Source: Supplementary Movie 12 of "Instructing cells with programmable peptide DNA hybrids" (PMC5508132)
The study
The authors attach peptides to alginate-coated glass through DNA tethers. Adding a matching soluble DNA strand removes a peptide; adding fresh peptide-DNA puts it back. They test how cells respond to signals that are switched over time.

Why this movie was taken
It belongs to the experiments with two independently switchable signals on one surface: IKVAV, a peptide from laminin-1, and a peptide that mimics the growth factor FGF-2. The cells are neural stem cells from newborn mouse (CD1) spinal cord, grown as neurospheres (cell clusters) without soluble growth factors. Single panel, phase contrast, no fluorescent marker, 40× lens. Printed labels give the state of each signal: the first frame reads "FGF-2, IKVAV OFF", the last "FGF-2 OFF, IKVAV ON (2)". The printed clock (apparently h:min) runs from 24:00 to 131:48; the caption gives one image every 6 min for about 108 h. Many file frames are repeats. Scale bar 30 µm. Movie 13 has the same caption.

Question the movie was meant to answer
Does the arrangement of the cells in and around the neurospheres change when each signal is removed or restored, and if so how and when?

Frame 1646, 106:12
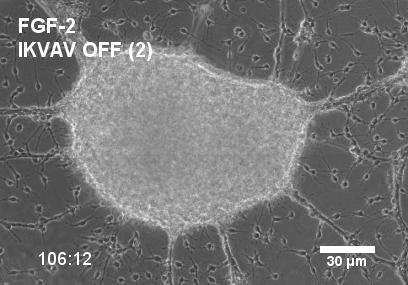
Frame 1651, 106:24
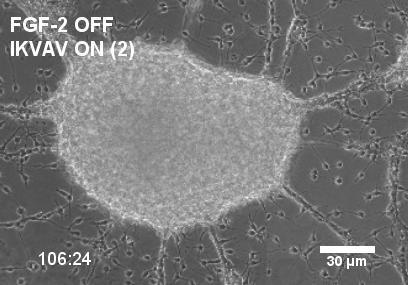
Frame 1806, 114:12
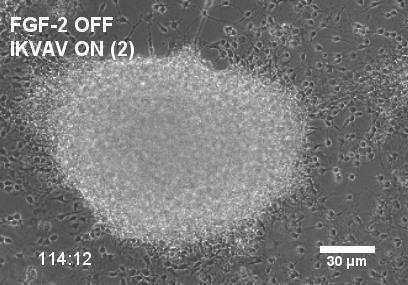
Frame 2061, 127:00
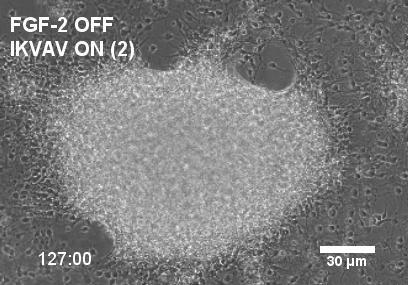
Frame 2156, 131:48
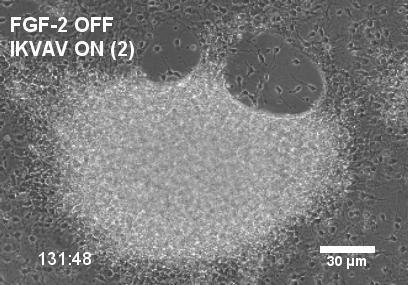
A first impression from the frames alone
A smooth, rounded clearing grows in spreading tissue while attached cells stay and accumulate inside it. Seen: with IKVAV labelled ON and FGF-2 OFF, a small opening among loosely spread cells becomes a smooth oval with a bright rim, about 30 by 25 µm at 127:00 and about 55 by 45 µm at 131:48 by the printed bar. Over the same hours other parts of the perimeter advance. Cells inside rise from a few to about a dozen, several with processes. Established: contractile cohesive layers can dewet adhesive surfaces when rim tension exceeds traction. Inference: the cleared substrate still holds single cells, so the likely cause is a tense, cohesive rim, not loss of ligand. The retreating edge may leave weakly cohesive cells behind, which would sort them from the cohesive tissue.

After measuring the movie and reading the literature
Spreading neurosphere reopens a cell-dotted bare patch
In two of two films with the same signal switches, part of the edge of a re-spreading cluster of neural stem cells later pulls back behind a smooth bright rim and opens a growing patch that still holds single cells; the cause is untested.

What is untested comes first: no rim cutting, contractility label, traction map or peptide image exists for this clearing, and my 40 calls are used. The cause is inference.

In the last phase the laminin peptide is restored and the FGF-2 mimetic removed, and the compact neurosphere spreads over most of its perimeter. At one upper edge it later does the opposite. A gap seen at about 121-122 h becomes a smooth oval, growing from about 250 um2 at 123.4 h to about 1900 um2 at 131.8 h. The aggregate-side rim stalls until about 124 h and then retreats at about 3 um/h. Lengths use a printed bar that may be too small.

Cells inside rise from one to about 15-20, largely in proportion to area; density rises modestly and stays below that of the loose field outside. Of 14 new long tracks, 11 begin near the rim, but a small hole favours that count, and division and crossing were not excluded.

The event occurs in 2 of 2 films of this phase: in Movie 13 a concave edge creeps forward, reverses at about 118-120 h and retreats at about 3.8 um/h. It was not seen in 4 of 4 other films opened; only one, a sphere cycled with the laminin peptide alone, is matched for peptide cycles. Similar holes open in the first peptide-OFF phase of this movie.

The most economical reading is local dewetting, a cohesive margin pulling back where grip is insufficient. Late texture flow away from the hole fits it. Two measurements do not: early rim retreat is faster than the texture beneath it moves, and the whole sphere drifts at about 1 um/h. Departure of rim cells and pull by the advancing side may therefore contribute. Cells on the cleared surface do not argue against ligand loss, because single cells also remain when the peptide is OFF. Patchy or fading peptide remains a strong candidate trigger. A role for FGF-2 rests on two spheres against one.

The source text reports only outward migration. Supplementary Fig. 19d prints this sphere with its clearing, uncommented, with a time that does not match the movie clock. Supplementary Figs 13-18 were not viewed. The nearest opened paper shows contractile hole opening and active dewetting in smooth muscle sheets. What remains new is the delayed, local reversal beside advancing edges in two double-switched neurospheres. The next test is to image surface peptide and cut the rim.

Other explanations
Percentages overlap, because a rival may be the trigger of the dewetting. 1) Uneven or fading IKVAV lowers adhesion locally, about 40%. For: looks like the IKVAV OFF holes; late onset; former smooth concave edges. Against: other edges spread; Movie 10 after the same number of IKVAV cycles re-spreads evenly (1 sphere). Peptide was not imaged here. 2) FGF-2 removal or differentiation changes cohesion or contractility, about 15-20%. For: 2 of 2 FGF-2-OFF films against 0 of 1 IKVAV-only film. Against: Movie 10 also lacks FGF-2, so absence alone is not enough; no film restores IKVAV with FGF-2 kept at the same late time. 3) The aggregate moves or is pulled by its spreading side, about 25% as a contributor: downward flow of about 1 um/h across the sphere supports it. 4) Cells at the rim leave or flatten, so the edge recedes without bulk retraction, about 15%: fits the early mismatch of rim and texture flow and the new tracks near the rim. 5) Local death, under 5%: a few rounded bright bodies beside it, no debris burst seen, cells extend processes; no death marker. 6) Focus, drift, splice or codec artefact, under 3%: straight block edges occur in the early OFF phase, not on this growing curved rim. 7) Repulsion by cells inside or a secreted repellent, about 5%: the hole precedes most of the cells.

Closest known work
Nearest opened: PMC10008632, smooth muscle sheets on fibronectin or plastic tear open under contractility, holes grow by retraction, clusters then form by active dewetting. Same: hole opening and a retracting cohesive edge. Differs: muscle sheet, static ligand, no aggregate spreading elsewhere at the same time. It cites cell-monolayer dewetting by Douezan et al. and active wetting by Perez-Gonzalez et al., which I did not open. PMC13469578 (opened in passages): monolayer model, citing MDCK holes on soft but not stiff gels. PMC12442610, PMC11285874: abstracts only, aggregate wetting and flows. PMC3142797: abstract only, chemorepellent openings under tumour spheroids. PMC5508132 (source, opened in passages): regrouping after IKVAV removal, and the unremarked picture. What is left as new: a delayed local reversal in a neurosphere on a switchable surface while other edges advance, in 2 of 2 films.

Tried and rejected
Automatic low-texture segmentation: excluded cells and leaked. Stage drift: unlikely from the arrow plot, where the far field hardly moves, though not averaged separately. 'Cells inside show ligand is intact': rejected, single cells also persist in IKVAV OFF phases. 'Cells accumulate' as enrichment: weakened, the count follows area, with density rising only from about 7-9 to 10-13 per 1000 um2. Bulk tissue retraction from the start: not supported by early flow. FGF-2 absence alone: weakened by Movie 10. Literature searches gave no closer neurosphere case, but cover only open titles and abstracts and returned much unrelated physics.

